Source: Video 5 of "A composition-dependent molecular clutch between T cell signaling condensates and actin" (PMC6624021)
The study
The authors rebuild T cell signalling condensates from purified proteins on supported lipid bilayers, and also film them in Jurkat T cells, to ask how the condensates interact with actin networks and whether their composition matters.

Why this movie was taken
It compares two altered versions of the protein N-WASP. There are no cells; this is TIRF microscopy of a glass-supported bilayer. Phosphorylated LAT (pLAT, Alexa488, green) is attached to the bilayer and forms condensates with Grb2, Sos1, pSLP-76, Nck and N-WASP. Actin filaments (rhodamine, magenta) are tethered to the same bilayer by the actin-binding domain of ezrin; overlap looks white. Left panel: N-WASP Neutral, whose basic (positively charged) region is replaced by an uncharged linker. Right panel: N-WASP Basic, with that region doubled. Muscle myosin II (100 nM) is added to act on the actin, with low salt and low ATP; 0 s is before its addition. Frames are 5 s apart, with a printed clock from 0 to 120 s. Each panel is 52 x 52 µm; scale bar 10 µm.

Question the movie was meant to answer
How are the condensates and the actin filaments arranged relative to each other over time, and does this differ between the two N-WASP versions?

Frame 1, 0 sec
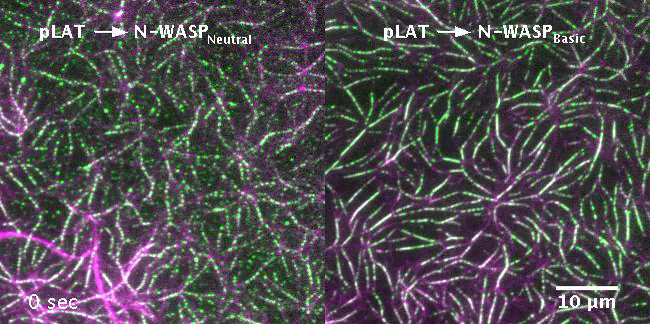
This is a stripped-down version of the T cell membrane after receptor activation. Phosphotyrosines on pLAT recruit Grb2, and Sos1 crosslinks Grb2. In T cells, SLP-76 reaches pLAT through the adaptor Gads rather than directly (PMC6669380); Gads is absent here, so another adaptor, perhaps Grb2, probably bridges pSLP-76 to pLAT. Nck binds pSLP-76, and Nck's SH3 domains hold N-WASP. These multivalent bonds gather the mobile, bilayer-bound pLAT into fluid condensates. In T cells, actomyosin flow carries LAT condensates toward the centre of the synapse. Here ezrin's actin-binding domain tethers the filaments independently, so any coupling between condensate and actin must come from the condensate's own proteins. N-WASP's basic region is a likely contact, since actin filaments are acidic. Adding myosin II will test whether each condensate type stays with actin as it moves.

Before myosin, both condensate types already associate with filaments, but to different degrees. With N-WASP Basic, nearly all the pLAT lies along actin as elongated, almost continuous rods, leaving the bilayer between filaments nearly empty; the condensates probably wet the filaments through many weak charge contacts. With N-WASP Neutral, pLAT forms smaller beads strung along filaments, with many round puncta lying off them. So removing the basic charge weakens the association without abolishing it, perhaps because other components such as Nck, or N-WASP's own actin-binding domains, also bind actin. The thick actin bundles in the Neutral panel carry little pLAT for their actin, and that uneven starting network should be remembered when comparing contraction.

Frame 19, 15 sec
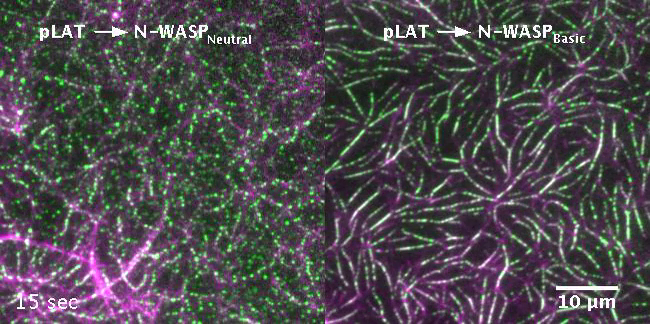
Myosin II has begun remodelling the Neutral network, and the ordered rows of condensates break up with it. Filament tracks start to blur and shift by 5–10 s; by 15 s much of the actin is a fine, grainy mesh, probably because motors are sliding, buckling and breaking filaments. The pLAT condensates persist as round puncta, so they have lost alignment rather than dissolved. Many have hardly moved: about six in ten bright puncta can be followed from 0 to 15 s, against about two in ten expected by chance, and these typically shift by less than about 0.2 µm. The rows therefore fade at least partly because actin slips past or away from condensates that stay put, as a weak grip would allow, although dim, tangled actin may still hold some of them. Around the thick bundles, which shift only modestly, some beaded rows survive.

The Basic network barely moves: its rods still lie along the same filaments, slightly more segmented at most. Many charge contacts might brace the filaments, but later or slower myosin engagement in this separate sample would look the same, so its coupling under motion is not yet tested.

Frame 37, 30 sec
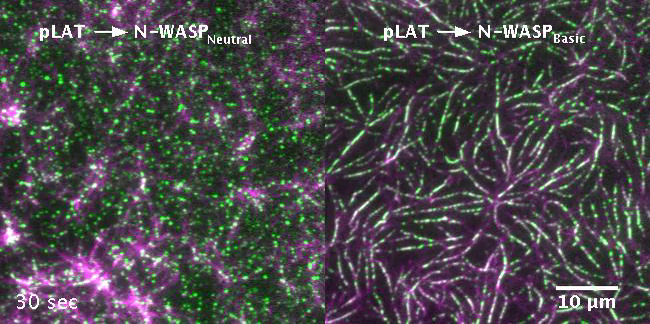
Myosin II is now contracting the Neutral network rather than only loosening it. Motors linking filaments of mixed polarity pull the grainy mesh into clumps. A small actin focus appears by 20 s and others at the edge of the field brighten. Between 20 and 30 s the thick bundles, which had shifted only modestly, shorten, fray and draw together into a broad, bright mass that is not yet compact.

As actin gathers, many pLAT condensates stay behind as round puncta in the clearing areas. About half of the bright puncta at 15 s can be followed to 30 s, roughly three times the chance rate, and most of those have moved by no more than about 0.2 µm. That strengthens the case that they have been released, since actin is leaving while they hold their places. The split is incomplete: other puncta overlap the foci and probably travelled in with the actin, so the Neutral grip is weak but not absent.

The Basic filaments only shift and bend slightly, their pLAT rods staying aligned as they become somewhat more segmented. This small motion is tracked by the condensates, but real contraction has not yet tested them.

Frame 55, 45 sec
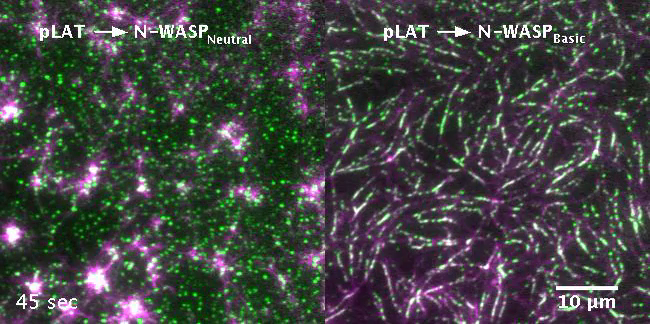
Myosin II has now divided the Neutral network into separate contracted foci. The thick bundles, only partly gathered at 30 s, pull apart by 35 s into neighbouring knots that are compact by 40 s. Elsewhere the mesh condenses into smaller clumps, probably because contraction breaks the links between them and each patch shrinks on its own. Round pLAT condensates remain spread over the actin-poor areas, so many have not followed the filaments. The knots also contain bright pLAT, so some condensates are carried in or trapped.

Myosin is now clearly remodelling the Basic network too. The arms of the central aster break up from 35 s, and the long rods become shorter, bent and reoriented. Most pLAT still lies along actin, so these condensates stay coupled through real filament movement, although more round puncta appear. This favours delayed or slower myosin action over rigid bracing, but charge contacts could themselves cause the slowing. No comparable foci have formed, so full contraction remains untested.

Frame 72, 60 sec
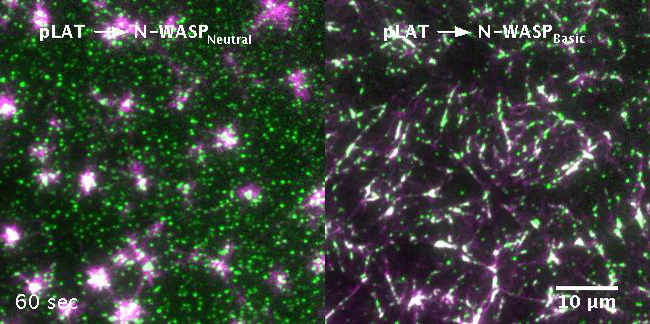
Myosin II is now contracting the Basic network, giving the test that was missing at 45 s, and most pLAT moves with the actin. From 50 to 55 s rods shorten, thicken and fold into V shapes, as if the underlying filaments are being buckled or drawn together at a crossing. By 60 s parts of the network have collapsed into compact clumps rich in both pLAT and actin, while the areas they vacate hold relatively few condensates. Many charge contacts per condensate probably let some bonds break while others hold, so the filament drags its condensate along. Rods drawn together may also fuse, since these condensates are fluid, but fusion is not resolved here. Contraction is still at an early stage: actin clumping has covered only about a quarter of its eventual range, and many rods are uncontracted. Grip is not perfect either, since some round puncta remain between clumps.

The Neutral network is well ahead, at roughly 70% of its eventual clumping. Its foci tighten in place and the mesh between them clears, while round pLAT puncta stay spread across the actin-poor bilayer, apart from the minority held in foci.

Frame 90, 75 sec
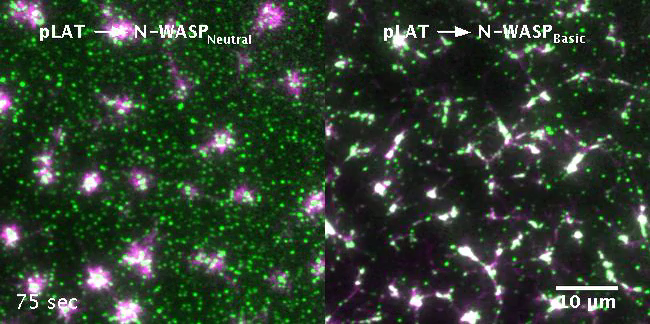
Myosin II is now gathering the Basic network into compact clumps, and the condensates go in with it. The arcs of short rods around the centre thin out between 60 and 70 s as their actin and pLAT are drawn into nearby nodes, and neighbouring, roughly parallel rods are pulled side by side and shorten into a single bright body by 70 s. Thin, beaded actin strands still link many clumps at 75 s, so they are probably under tension and contraction is unfinished. The vacated bilayer is nearly dark, apart from scattered round puncta that were released or never bound. Coupling therefore survives large-scale contraction, with modest losses.

The actin signal near the bilayer has fallen since 0 s by about half in Neutral and over a third in Basic. Each fall accompanies that sample's own contraction, so steady bleaching alone is unlikely. Piled-up filaments may rise out of the thin layer that TIRF illuminates, or some may be lost to solution.

The Neutral network changes little: a few foci tighten and their last strands shorten, while the pLAT puncta between them stay put. Within its looser foci, pLAT still appears as separate grains, whereas Basic clumps look continuous. Firmer wetting of actin might favour merging in the Basic clumps, but they are too bright to show whether the condensates have truly fused.

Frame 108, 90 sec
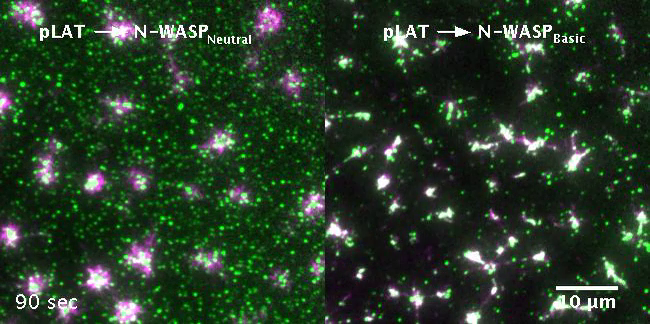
Myosin II is breaking the Basic network into separate contracted clumps, as the Neutral network did earlier, but here the pLAT stays with the actin. Near the centre, a sagging beaded strand is drawn straight by 80–85 s and its pLAT shortens into a thicker segment beside the neighbouring nodes, which supports the earlier guess that these links were under tension. Other thin bridges then fade or part, probably because they snap or are reeled in. A beaded arm retracts toward one large clump, leaving a few pLAT bodies near its old outer end, so some material is lost when links fail. Lower down, an actin-rich clump and a compact pLAT-rich one move together and touch by 90 s, although fusion is not resolved. Motion is slowing as links run out.

The Neutral network barely changes. Its foci hold their places and the pLAT puncta between them stay dispersed, so released condensates are not being recaptured to any visible extent.

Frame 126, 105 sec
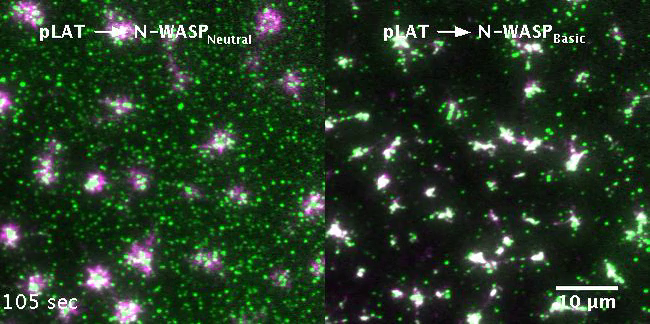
Myosin II contraction has almost stopped in both networks. In the Basic sample a few elongated pLAT-actin bodies shorten slightly, but most clumps hold their places. Thin actin strands still join some neighbouring clumps, including the central pair, without drawing them together. My earlier explanation that motion slows as links run out is therefore incomplete: the remaining links may be slack, or balanced against the ezrin tethers, or the motors may be stalling as the low ATP is used up. The movie cannot separate these.

The Basic clumps stay angular and branched rather than rounding up as free fluid droplets tend to. Their condensates are probably still spread along the compacted actin, which would set their shape, although slow relaxation is also possible.

The Neutral sample shows no clear change. Its pLAT puncta remain scattered between the actin foci, so the two arrangements persist even as contraction stalls: mostly co-gathered in Basic, largely separated in Neutral.

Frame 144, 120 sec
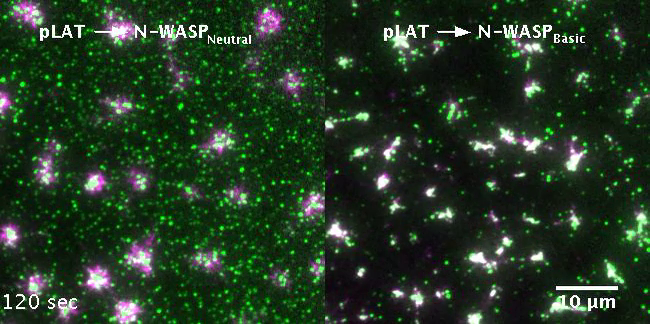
Both networks have now stopped moving: the foci, the clumps and even the thin actin strand joining the central Basic pair hold from 105 to 120 s. The contracted actin does not spread back out either. Myosin heads that run low on ATP are known to lock onto actin, so stalled motors may be acting as crosslinks, though tangling and ezrin tethering could also hold the structures. The Basic clumps stay angular, which fits pLAT condensates still spread along compacted actin but does not exclude slow relaxation.

The final arrangement keeps the difference seen during contraction. N-WASP Basic condensates mostly ended up with the actin, apart from scattered puncta, which are more numerous toward one edge of the field. Many Neutral condensates remain dispersed between foci, with a minority held as grains inside them. N-WASP's basic region therefore appears to strengthen the grip on moving actin, although the networks differed at the start and contracted at different times.

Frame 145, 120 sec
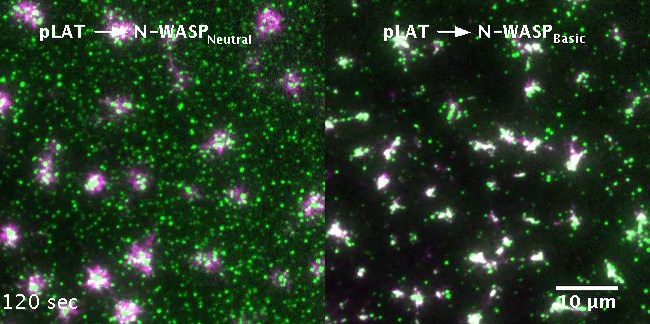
This frame carries the same 120 s clock as the last one and shows the same arrangement down to individual puncta, so it is probably a held final image. No time has passed for the proteins, and it adds no evidence that the networks are stable; that rests on the 105 to 120 s comparison.

The end state still shows the difference in grip. Within the looser N-WASP Neutral foci, pLAT sits as separate round grains in a haze of actin, and many similar puncta lie on the actin-poor bilayer around them. Those condensates were probably trapped or weakly held without spreading along the filaments. Most N-WASP Basic pLAT instead overlaps the compacted actin in irregular clumps, as expected if many charge contacts keep it attached while myosin pulls. A still image cannot show whether those contacts are still exchanging.

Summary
Multivalent bonds among pLAT, Grb2, Sos1, pSLP-76, Nck and N-WASP hold the condensates together. Ezrin's domain tethers actin separately, so the condensates must grip filaments through their own proteins, probably in large part through N-WASP's basic region. At 0 s, N-WASP Basic condensates lie along filaments as rods, while Neutral ones form beaded rows plus many off-filament puncta.

Myosin II remodels the Neutral network from 5–15 s, breaking up the rows. It gathers the actin into foci from about 20 s, reaching half its final clumping at about 50 s and 90% by 75 s, while many condensates stay in place as round puncta. The Basic network only shifts and bends until about 30 s. Its arms break up from 35 s, its rods fold and shorten at 50–60 s, and it reaches half its final clumping at about 70 s and 90% by about 90 s, with pLAT and actin collapsing together into linked clumps. Some links then part, leaving scattered puncta. Actin signal near the bilayer falls in each sample as it contracts, perhaps because clumps rise out of the TIRF layer or filaments are lost. Both networks have almost stopped by 105 s and keep their arrangements to 120 s, perhaps because the motors stall or the links are lost.

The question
The two versions differ throughout. Basic condensates align with actin at 0 s, stay on bending filaments at 45 s, and mostly move into the contracted clumps at 60–75 s, with modest losses. Neutral condensates start partly aligned and lose their rows by 15–30 s. Of the puncta lying between Neutral foci at 120 s, about two thirds can be followed back to 30 s (about one in ten by chance), with shifts of only about 0.2 µm, so actin left them behind. At 120 s the most actin-rich 15% of the field holds about 40% of the condensed pLAT in Neutral and at least 70% in Basic, where saturation hides some.

Companion movies of contracting networks give a scale by the same measure: about 35% for condensates built only to Sos1 and 80% with ordinary N-WASP. Neutral thus behaves almost like a condensate without N-WASP, and doubling the basic region adds no visible gain over the ordinary protein.

The movie answers the question of arrangement clearly. It answers only partly why they differ: there is one field of each, and the starting networks and contraction times are unlike. A stronger grip from the basic region is the best reading, but the movie does not measure binding.

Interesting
1. Basic actin contracts about 20 s later than Neutral actin. Charge-rich condensates might crosslink filaments or block myosin sites, but slower myosin arrival is equally possible. In companion movies, networks with ordinary N-WASP or with Grb2 Basic contract about as early as the Sos1-only network, so positive charge alone does not always delay contraction. Confidence is low. Test: replicate with matched actin, label the myosin, and include condensate-free controls.

2. Basic rods become more segmented by 30 s, before large-scale contraction, while the actin beneath changes little. Fluid coating a filament might break into beads, or small filament movements might sever it. Confidence is moderate for the segmentation and low for the cause. Test: film without myosin, measure segment spacing, and bleach single rods to measure fluidity.

3. Neutral pLAT stays as separate grains inside foci, while Basic clumps look continuous yet angular. Actin might keep Neutral grains apart, whereas wetting might merge Basic condensates and hold their shape; slow relaxation could also explain the angular clumps. Confidence is low, since the Basic clumps are too bright to resolve. Test: mix two pLAT colours, bleach clumps, then depolymerise the actin and watch for rounding.

